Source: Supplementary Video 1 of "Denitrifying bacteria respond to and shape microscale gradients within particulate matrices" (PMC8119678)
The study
The authors embed the bacterium Pseudomonas aeruginosa PAO1 in small agarose discs, used as model particles, and study growth, oxygen and the expression of two denitrification genes inside them when nutrients enter only from the side.

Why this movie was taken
It is a basic time-lapse of the model system. Two PAO1 reporter strains, NarK-GFP (nitrate reductase) and NirS-dsRed (nitrite reductase), were mixed in equal portions and embedded in one agarose disc, 3 mm across, held in a gastight millifluidic device. LB medium with 1 mM nitrate flowed past continually at about 0.7 mm per second. The single greyscale panel shows the whole disc; its outline is the large circle. The imaging mode is not stated, so brightness should not be read as reporter expression. One image every 30 min, from 00:00 to 23:30 (hours:minutes, printed top left). Scale bar 0.75 mm.

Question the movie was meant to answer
What do the bacteria embedded in the disc do over about a day, and how does this compare between different places in the disc?

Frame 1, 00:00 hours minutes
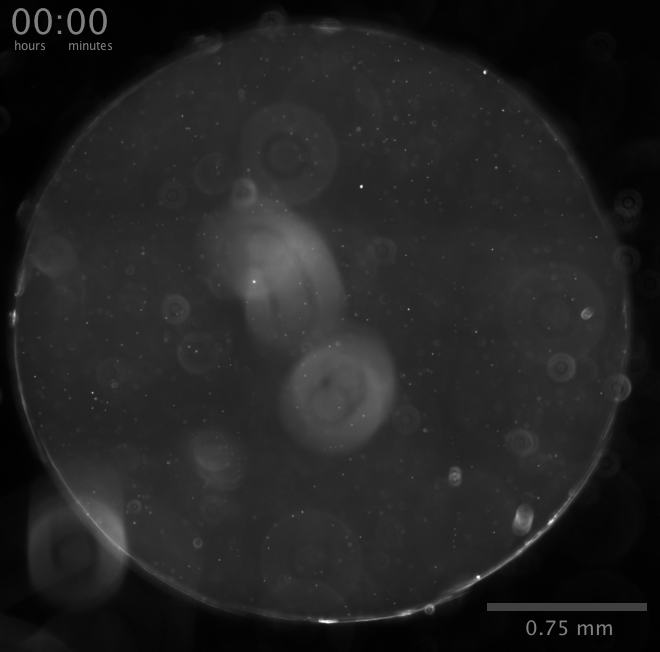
The agarose disc works as a simplified particle: its gel pins *Pseudomonas aeruginosa* cells in place, so daughters of a dividing cell should stay together as a clonal microcolony, while small solutes diffuse freely. LB, nitrate and any dissolved oxygen enter only through the side wall, so a cell's distance from the rim sets its supply. PAO1 preferentially respires oxygen; when oxygen runs short it can respire nitrate, with nitrate reductase (Nar) making nitrite and nitrite reductase (NirS) reducing that to nitric oxide. The two mixed strains each report one of these steps, but this greyscale panel cannot tell them apart or show expression. The experiment asks whether cells near the rim and cells in the core, about 1.5 mm inward, grow differently once the population's own consumption outpaces diffusion.

At time zero the population is sparse and has not visibly grown. Tiny isolated points, probably single cells or small clumps, are scattered through the gel from rim to centre with no clear radial pattern, so later regional differences should not simply reflect seeding. With so few consumers, oxygen is probably still available throughout, though it is not measured here. The large hazy rings are out-of-focus objects, not colonies.

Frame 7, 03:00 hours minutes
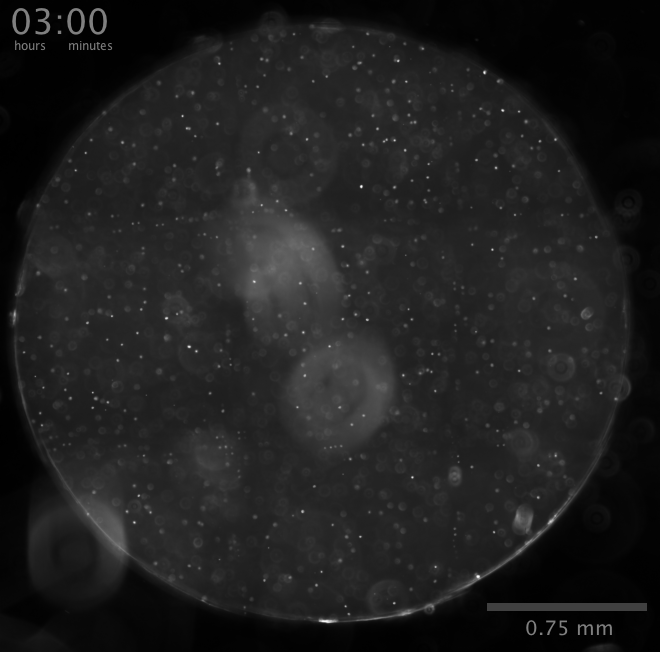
The embedded bacteria are now growing in place throughout the disc. Points already visible at time zero keep their positions and brighten, while many more appear between them, gradually over the first hour and plainly by 01:30 to 02:00. The newcomers are probably not arrivals: single cells too faint to detect at the start have likely divided into clonal clusters that send more light to the camera. The many small soft rings that appear alongside them are probably young microcolonies above or below the focal plane.

Microcolonies near the centre emerge on about the same schedule as those near the rim, with no clear radial gradient. Small solutes can diffuse 1.5 mm through agarose in tens of minutes, so this even growth suggests that supply, plus whatever the gel held initially, still meets the sparse population's demand. Core cells may therefore still be respiring oxygen, though the movie cannot show which acceptor they use.

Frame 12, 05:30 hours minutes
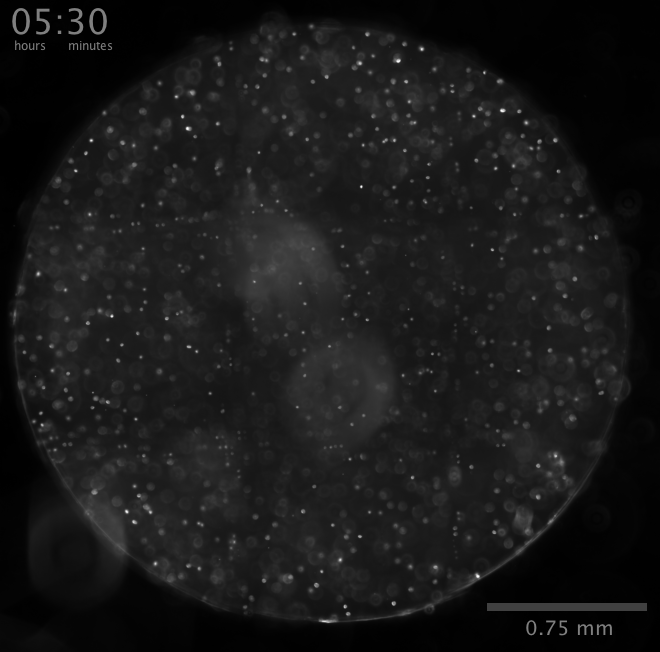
The population is splitting by position, and the split spreads from the inside out. The innermost microcolonies stop brightening at about 03:30, those 0.7 to 1 mm below the side wall at about 04:00, and those 0.4 to 0.7 mm deep at about 04:30 to 05:00. Colonies in the outer 0.4 mm keep going and nearly double the light they send between 03:00 and 05:30, while central ones stay small points that barely change. The haze and a few specks that never grow also dim, so illumination or shading has shifted and very slow core growth could be masked; that would not brighten only the outer colonies.

Core cells grew on schedule earlier, so this is probably a newly imposed limit rather than poor seeding or dead cells. An arrest that starts in the centre and moves outward is what a retreating supply front would produce. Oxygen is the likeliest solute: as outer cells multiply, they respire it before it reaches the centre, and the oxygenated shell thins. Core cells might then turn to nitrate, which supports slower growth, but outer cells could also be depleting carbon sources or nitrate. The movie measures none of these, so the limiting solute remains inferred.

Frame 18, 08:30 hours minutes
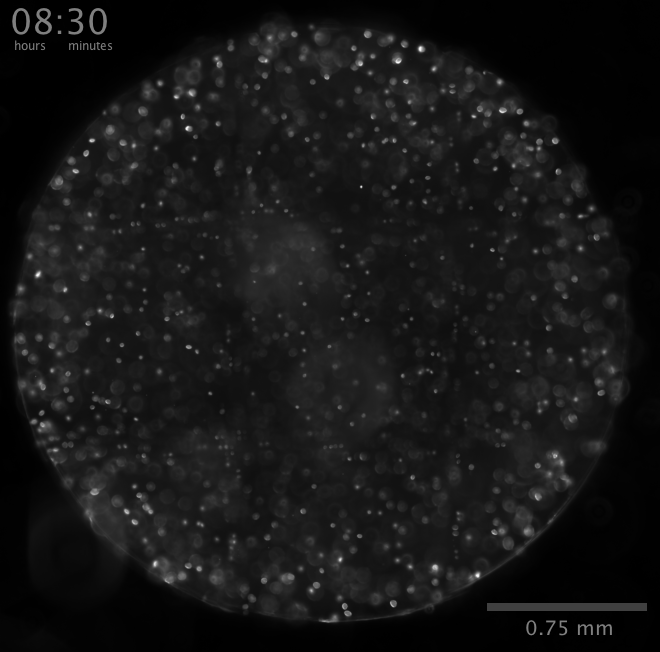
The rim microcolonies are now taking most of the growth, and at first the zone of fast growth tightens toward the side wall. Colonies in the outer 0.2 mm enlarge steadily from point-like spots into distinct bodies, from about 20 to 30 µm in apparent width, blur included. Those 0.2 to 0.4 mm deep slow after about 05:30, mid-depth ones thicken only slightly, and central ones remain small.

The interior has not shut down for good, however. After a pause of about three hours, central and deep colonies begin to send more light again from about 06:30 to 07:00, by about a fifth at 08:30. Non-growing specks and the haze keep dimming meanwhile, so brighter illumination cannot explain it.

The tightening fits positive feedback: each division near the wall adds another consumer, so incoming oxygen is used up over a shorter distance. The pause and recovery inside would fit cells that lost oxygen and then built the machinery to respire nitrate. In alginate beads without oxygen, *P. aeruginosa* grew only when nitrate was supplied (PMC5818519). A changed supply of carbon or another nutrient could also restart growth, and nothing here reports respiration.

Many colonies are oval, near the rim and deeper. This is probably mechanical: *E. coli* colonies become oblate in agarose above about 0.4% (PMC10579341). Colonies stay where they were seeded, so confinement still holds.

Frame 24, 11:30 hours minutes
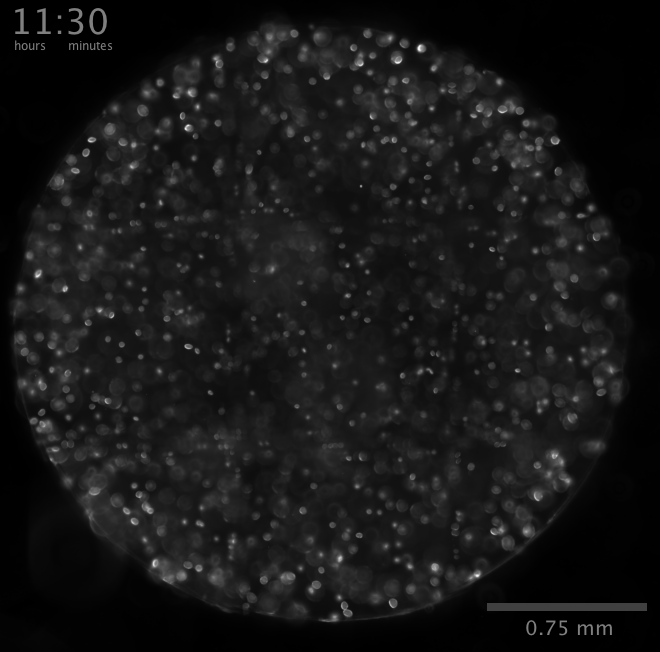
The interior population is growing again at nearly the same relative pace as the rim. Over these three hours central, mid-depth and rim microcolonies all widen by roughly a fifth to a third, or about one doubling of a compact colony's volume. Mid-depth and central colonies thicken from points into small ovals, with typical widths near 26 µm, against about 35 to 40 µm near the side wall. The size gradient therefore persists mainly because the core lost several hours of growth earlier. Defocus is unlikely to explain the enlargement, because a tiny speck at mid-depth stays sharp and no wider, though it dims, while its neighbours grow.

A slow but continuing energy supply fits this pattern. Nitrate may reach deeper than oxygen if outer cells prefer oxygen and leave nitrate unused, letting inner cells grow by denitrification. In alginate beads nitrate likewise allowed *P. aeruginosa* to grow deeper below the surface (PMC5818519). Traces of oxygen, or fermentation of LB components such as arginine, could also contribute; this movie cannot separate them. Similar relative growth at all depths suggests that, for now, whatever the inner cells use is not being used up before it reaches them. Colonies hold their positions, so the enlargement is local division, not migration inward.

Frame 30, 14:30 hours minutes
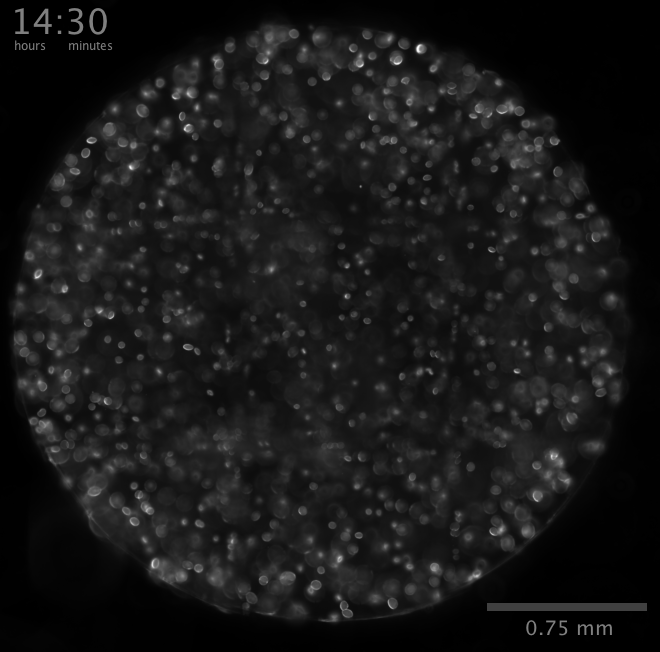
The whole population keeps growing at a steady, moderate pace, in the core as well as at the rim. Over three hours microcolonies at every depth widen by roughly a sixth to a third, or about one doubling of volume. Typical widths are now about 45 µm near the side wall, 35 µm at mid-depth and 30 µm in the core, so all zones advance together and the earlier size difference is carried forward.

This is well below the aerobic maximum. In well-aerated rich medium PAO1 doubles in about half an hour, which would give around six doublings and quadruple a compact colony's diameter. It is also slower than the 0.7 divisions per hour reported for PAO1 in anoxic LB with abundant nitrate (PMC4208399). Even cells near the supply are therefore probably limited. Outer colonies probably compete for oxygen and carbon, cells inside a dense colony may be shaded by their neighbours, and resistance from the gel could add to this. Inner colonies may be living on nitrate left over by the outer ones, but that remains inferred.

Many colonies look bright-edged with dimmer interiors. This could be light scattering at a dense boundary, so it does not show hollowing or death. Colonies keep their positions, with no visible dispersal.

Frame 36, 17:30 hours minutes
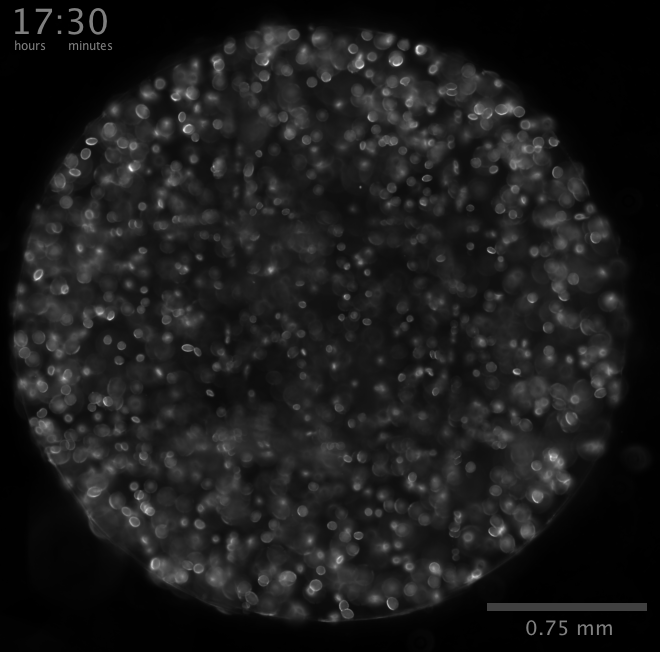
The microcolonies are still growing throughout the disc, with no plateau yet. Over these three hours rim colonies widen from about 45 to 53 µm, mid-depth ones from about 35 to 40 µm, and central ones from about 30 to 35 µm. That is roughly a fifth to a third in every zone, so most colonies complete about one volume doubling. Colonies 0.2 to 0.4 mm below the side wall widen at least as fast as those right at it.

Core cells, more than a millimetre from the flowing medium, therefore still receive enough of some electron acceptor and carbon source to divide. Nitrate respiration remains the simplest explanation, but the movie does not report it. The continued similarity between depths suggests that outer growth has not yet cut off the inner supply.

Colonies in the outer half also send more light, the core only slightly more. Specks that do not grow stay at constant brightness from about 16:00, so a general change in exposure is unlikely; larger and perhaps denser outer colonies, including overlapping out-of-focus ones, would give this. Colonies remain in place, with no sign of dispersal from them.

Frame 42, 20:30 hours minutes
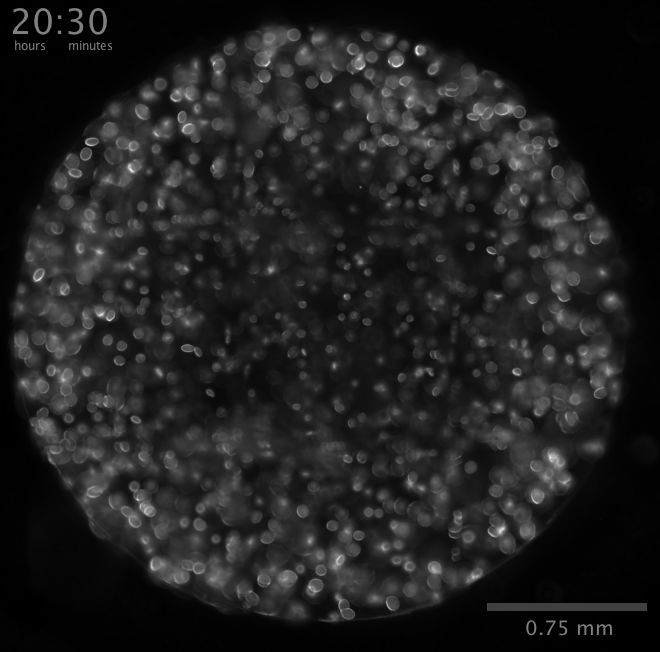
The core now stops growing while the outer population carries on, so the disc divides into zones a second time. Central microcolonies, more than 1 mm deep, hold at about 35 µm from around 17:30, and those 0.7 to 1 mm deep widen by less than a tenth. Colonies in the outer 0.4 mm still widen by about an eighth to a quarter, or half to one volume doubling, and rim ones reach about 60 µm. Those just inside the rim, 0.2 to 0.4 mm deep, grow at least as fast as the outermost, and mid-depth ones lie in between.

The arrest again begins in the centre, as expected if the larger outer population now removes something the core was living on. Nitrate or a usable carbon source are the likeliest candidates, since oxygen was probably lost to the core much earlier. Accumulated waste or nitrite, or starvation responses, could also restrain division. A halt in growth is not death; core cells may still spend a trickle of energy on maintenance.

Colonies in roughly the outer third of the radius also send clearly more light, while central ones do not. Non-growing specks keep constant brightness, so this is not an exposure change; bigger colonies explain much of it, and denser packing may add. No colony visibly breaks open or disperses.

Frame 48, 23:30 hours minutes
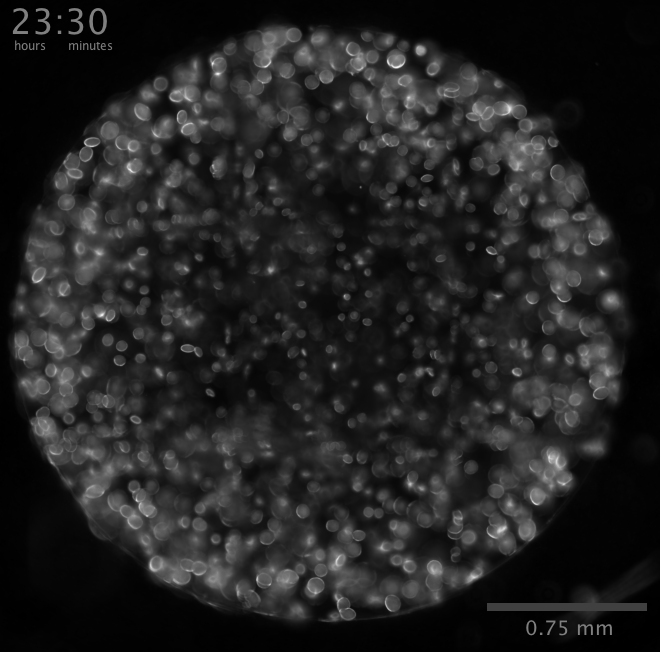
The outer population is still growing, while the core has stopped and the arrest is spreading outward. Colonies in the outer 0.4 mm widen by about an eighth over these three hours, or roughly half a volume doubling, and some now crowd against neighbours. Mid-depth colonies, which were still widening clearly up to 20:30, slow to less than a tenth. Central colonies keep the same size and place. If outer cells are removing nitrate or carbon over an ever shorter distance, successive zones would lose their supply in this order, though the movie measures neither.

Typical rim colonies now span about 60 to 70 µm, the largest about 80 µm, and central ones about 35 µm. Nearly twofold in diameter means roughly five- to sixfold in volume, or between two and three extra doublings at similar packing. Because both regions started growing together and grew at similar rates through the middle of the day, the gap records mainly two periods when the core stood still and the rim did not. Core growth between them is compatible with denitrification, but neither solutes nor gene expression are measured.

A hazy streak appears outside the disc by 21:30 and persists. It could be a biofilm streamer or a fibre; no embedded colony visibly releases it.

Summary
The agarose disc pins dividing PAO1 cells into stationary microcolonies, while solutes enter only through the side wall. Outer cells therefore meet oxygen and nutrients first, and their consumption limits what reaches the core.

At 00:00 sparse points, probably cells or small clumps, lie throughout the disc. By 03:00 microcolonies have emerged at similar times from rim to centre, suggesting that supply still met demand everywhere. Growth then stalls from the inside out: in the core at about 03:30, at mid-depth by about 05:00, while the outer 0.4 mm continues. Loss of incoming oxygen to the growing outer population is the likeliest cause. From about 06:30 to 07:00 the interior resumes, and from 08:30 to 17:30 all depths grow at similar relative rates, about one volume doubling per three hours. This is compatible with nitrate respiration but does not demonstrate it. From about 17:30 the core stops again, and slowing spreads to mid-depth, while outer colonies keep widening. By 23:30 rim colonies typically span 60 to 70 µm and central ones about 35 µm. Colonies stay where they formed, so local division, not migration, builds this gradient. Solutes and gene expression were not measured.

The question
The embedded bacteria grow into separate, stationary microcolonies. Growth starts together across the disc, then differs with depth in two episodes: an early pause in the interior and a late arrest that begins in the core. Between them, core and rim grow alike. Colonies near the side wall end largest, mid-depth ones are intermediate, and core ones smallest.

The movie answers the growth question clearly. The 00:00 frame shows scattered seeding, 05:30 the first split, 11:30 renewed interior growth, 17:30 the end of growth in the core, and 23:30 the lasting gradient. It answers only partly how much biomass forms, because many colonies are out of focus, early ones are too small to size well, and packing is unknown. It does not show why the regions differ: oxygen is likely for the first split and nitrate or carbon for the second, but none is measured, and the two strains cannot be distinguished.

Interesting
The interior pauses for about three hours and then resumes. Cells may have needed that time to switch from oxygen to nitrate, or another nutrient may have become available again. I have moderate confidence in the pause and low confidence in its cause, because illumination drifts at the same time. Oxygen imaging with the two reporters, and discs run without nitrate, would test it.

Many colonies develop bright edges and dimmer interiors, plain by 17:30 and 23:30. Outer cells may shade inner ones from nutrients, leaving an active shell, but scattering at a dense boundary could look the same. I have low confidence in a biological shell. Confocal sections with a growth reporter and live/dead stain would separate these.

Many colonies become oval rather than round, in the core as much as near the rim. Dividing cells may wedge the gel open along planes; *E. coli* colonies become oblate in agarose above about 0.4% (PMC10579341). Some apparent ovals could be spheres distorted by defocus. I am moderately confident in the mechanical explanation. Three-dimensional imaging in agarose of different stiffness would test it.

At least one tiny, sharp speck at mid-depth, visible at 00:00, never widens, and fades to about a third of its light by mid-movie, while neighbours enlarge. It could be a dead or dormant cell, or simply debris, which I consider at least as likely. Viability staining, a constitutive marker, and cell-free control discs would tell. If it is a cell, starting state as well as position affects colony growth.

